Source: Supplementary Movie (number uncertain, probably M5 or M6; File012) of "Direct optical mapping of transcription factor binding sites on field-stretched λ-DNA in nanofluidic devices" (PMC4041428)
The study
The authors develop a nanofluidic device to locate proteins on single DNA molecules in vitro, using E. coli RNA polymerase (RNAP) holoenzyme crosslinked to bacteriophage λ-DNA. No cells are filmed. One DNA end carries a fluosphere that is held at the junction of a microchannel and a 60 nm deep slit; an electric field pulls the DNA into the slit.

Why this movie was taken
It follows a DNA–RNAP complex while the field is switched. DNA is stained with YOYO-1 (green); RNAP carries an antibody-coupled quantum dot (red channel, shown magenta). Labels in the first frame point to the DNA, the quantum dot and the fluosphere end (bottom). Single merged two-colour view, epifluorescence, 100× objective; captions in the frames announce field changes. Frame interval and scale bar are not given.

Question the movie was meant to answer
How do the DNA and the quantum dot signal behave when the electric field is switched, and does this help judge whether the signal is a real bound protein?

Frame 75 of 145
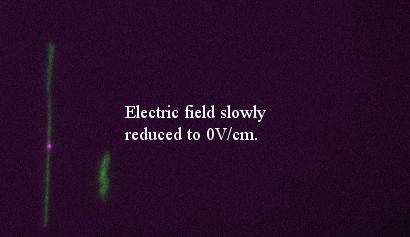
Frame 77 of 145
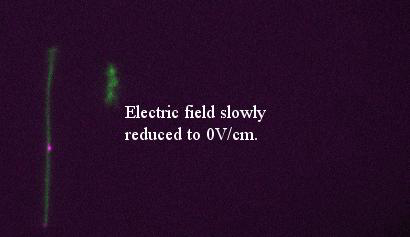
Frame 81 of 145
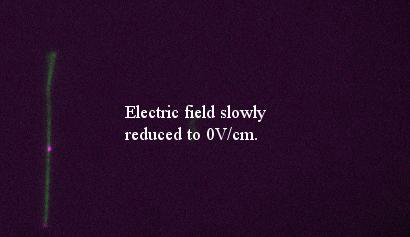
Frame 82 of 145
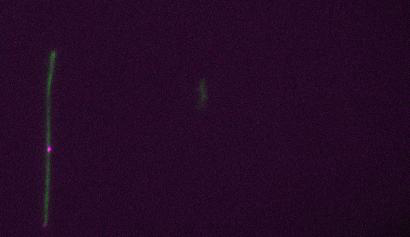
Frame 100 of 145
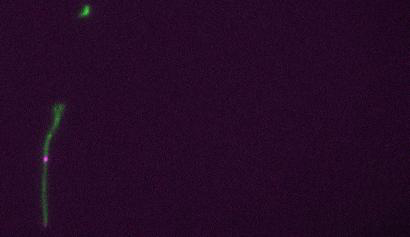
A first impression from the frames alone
Free-DNA velocity passes smoothly through zero and levels off at a negative value, suggesting a hidden backflow or an overshot field. Seen: rough steps from the sheets, as a share of the tether's starting length per frame, are about +24% (75-77), +18% (77-79), +11% (83-87), +8% (87-91), +5% (91-95), +3% (95-99), 0 (99-100), -1% (100-103), -5% (103-107), then a near plateau of -6 to -7% (107-118). A second molecule elsewhere also returns at about -6% (120-122). The return slows by 124-125, before or at the field-on caption. Inference: an approach to a plateau is expected if a constant reverse flow (pressure or level difference) was present all along and the field only reached true zero near frame 107. Frame 100, where DNA stalls, would then be a balance point, not zero field. A voltage taken slightly negative and then held would look the same. The early slowing suggests the drive changed before the caption. If a backflow exists, stall, recoil and the ejection of the tether are not a pure zero-field response.

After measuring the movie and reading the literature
Loose DNA flows backwards as field is lowered
In one film, as the electric field is turned down, both of the loose DNA molecules seen late in the ramp drift back towards the slit entrance at about an eighth of full forward speed, so something other than a simple zero field is pushing them; what does so was not tested.

What cannot be tested comes first. There is no voltage log, frame interval or neutral tracer, and the reversal is seen in one film, one ramp and two molecules. The motion is measured; its cause is inferred.

The film follows a tethered DNA molecule while the field drawing it into a 60 nm slit is turned down. Loose DNA beside it reports whatever drives the slit. At full field it crosses 91-107 pixels per frame. This falls through the ramp; molecule A stops near frame 100 and then returns 183 pixels in 18 frames, where diffusion would give about 15. Molecule B, 140 pixels aside, enters already moving back, and for frames 119-120 both are seen returning together. So 2 of 2 late molecules reverse, at 12.0 +/- 0.9 pixels per frame on average, about an eighth of full speed, while the fluosphere stays put.

The 'plateau' is weaker. Ramp-then-hold fits best, but for A a cubic curve does almost as well, and the return is faster after frame 110 than before. The weakening from frame 122, ahead of the field-on caption, rests on B alone. A also slid 37 pixels sideways during frames 100-110, which I cannot explain.

Entropic recoil can pull out an anchored strand, but A turned back about 21 um inside, attached to nothing seen. Some drive must exist. A constant backflow and a reversed field both predict a smooth crossing. Scale favours the field: with the stated 200 um slit, the return needs about 8 cm of water at 1 s per frame, more if frames are closer. Figure 1d confirms that the slit's long side runs along the DNA, though the stated width looks too small. A slightly negative supply or polarised gold electrodes is easier. I put reversed electrical drive at 68% and backflow at 20%. A discharging electrode alone would predict decay, which is not seen before frame 122.

In frames 109-118 the tether's free end folds and streams past its anchor with the dot still in the loop. Since nearby loose DNA is being driven back, this ejection need not be pure zero-field recoil. The dot staying on the DNA, the paper's point, is unaffected.

File013, the only other field-off film, has no identifiable loose DNA. The text and Figures 1, 2, 4 and 5 viewed do not report the reversal, nor did ten searches. It is a real but probably ordinary apparatus effect.

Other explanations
1. Constant pressure backflow (about 20%). For: smooth crossing and near plateau are just what it predicts. Against: a 60 nm x 200 um slit needs about 7 cm of water per um/s at water viscosity; the return is 1.2 um per frame, so 8 cm at 1 s per frame and 28 cm at 0.3 s; 2.5% PVP would raise this. Caveats: frame interval unknown; the text's 10 um slit width disagrees with tracks spread over about 23 um. Fig. 1d shows the long side running between the microchannels, about 4-5 times the width by eye, so if 23 um is the least width the length is at least about 100 um and the need at least halves at most.
2. Electroosmosis from the applied field: falls to zero with it (established knowledge). About 2%.
3. Entropic recoil: fits the tether, not detached DNA far inside. About 1%.
4. Diffusion or stage drift: against checks. Under 1%.
5. Diffusio-osmosis, evaporation or concentration polarisation: untested, about 8%.

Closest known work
Nearest opened: PMC4041428 (the source; passages): same movie and tether recoil; left over is the measured reversal of free DNA. Opened in passages: PMC5634460, electric-field entry of DNA into nanochannels; its fluid backflow is driven by counterions around a trapped molecule with the field on, different from drift left after the field is lowered. PMC6190325, electrode materials for DNA chips; no reverse drift in the passages found. Listing only, not opened: PMC7910579 (evaporation flow in gas-permeable nanoslits; here silica and glass), PMC5102024 (DNA relaxation time in a nanochannel). Ten searches in the open PMC subset found no report of this. Residual drift at nominal zero voltage is familiar practice in electrokinetics (established knowledge, no citation found).

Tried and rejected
Stage drift, repeated frames, diffusion, line and exponential fits. A cubic was not rejected. File013 tether tips retract about 10-20 px/frame, but this mixes recoil with drift, so not used as a tracer. Free DNA in File013: none identified. A's sideways shift of about 37 px in frames 100-110 was noted afterwards and runs against a purely lengthwise drive; B did not share it in frames 119-127 (small drift the other way); left unexplained. Frame interval not recoverable; x jitter suggests 0.3-0.7 s only if a recalled diffusion coefficient holds.

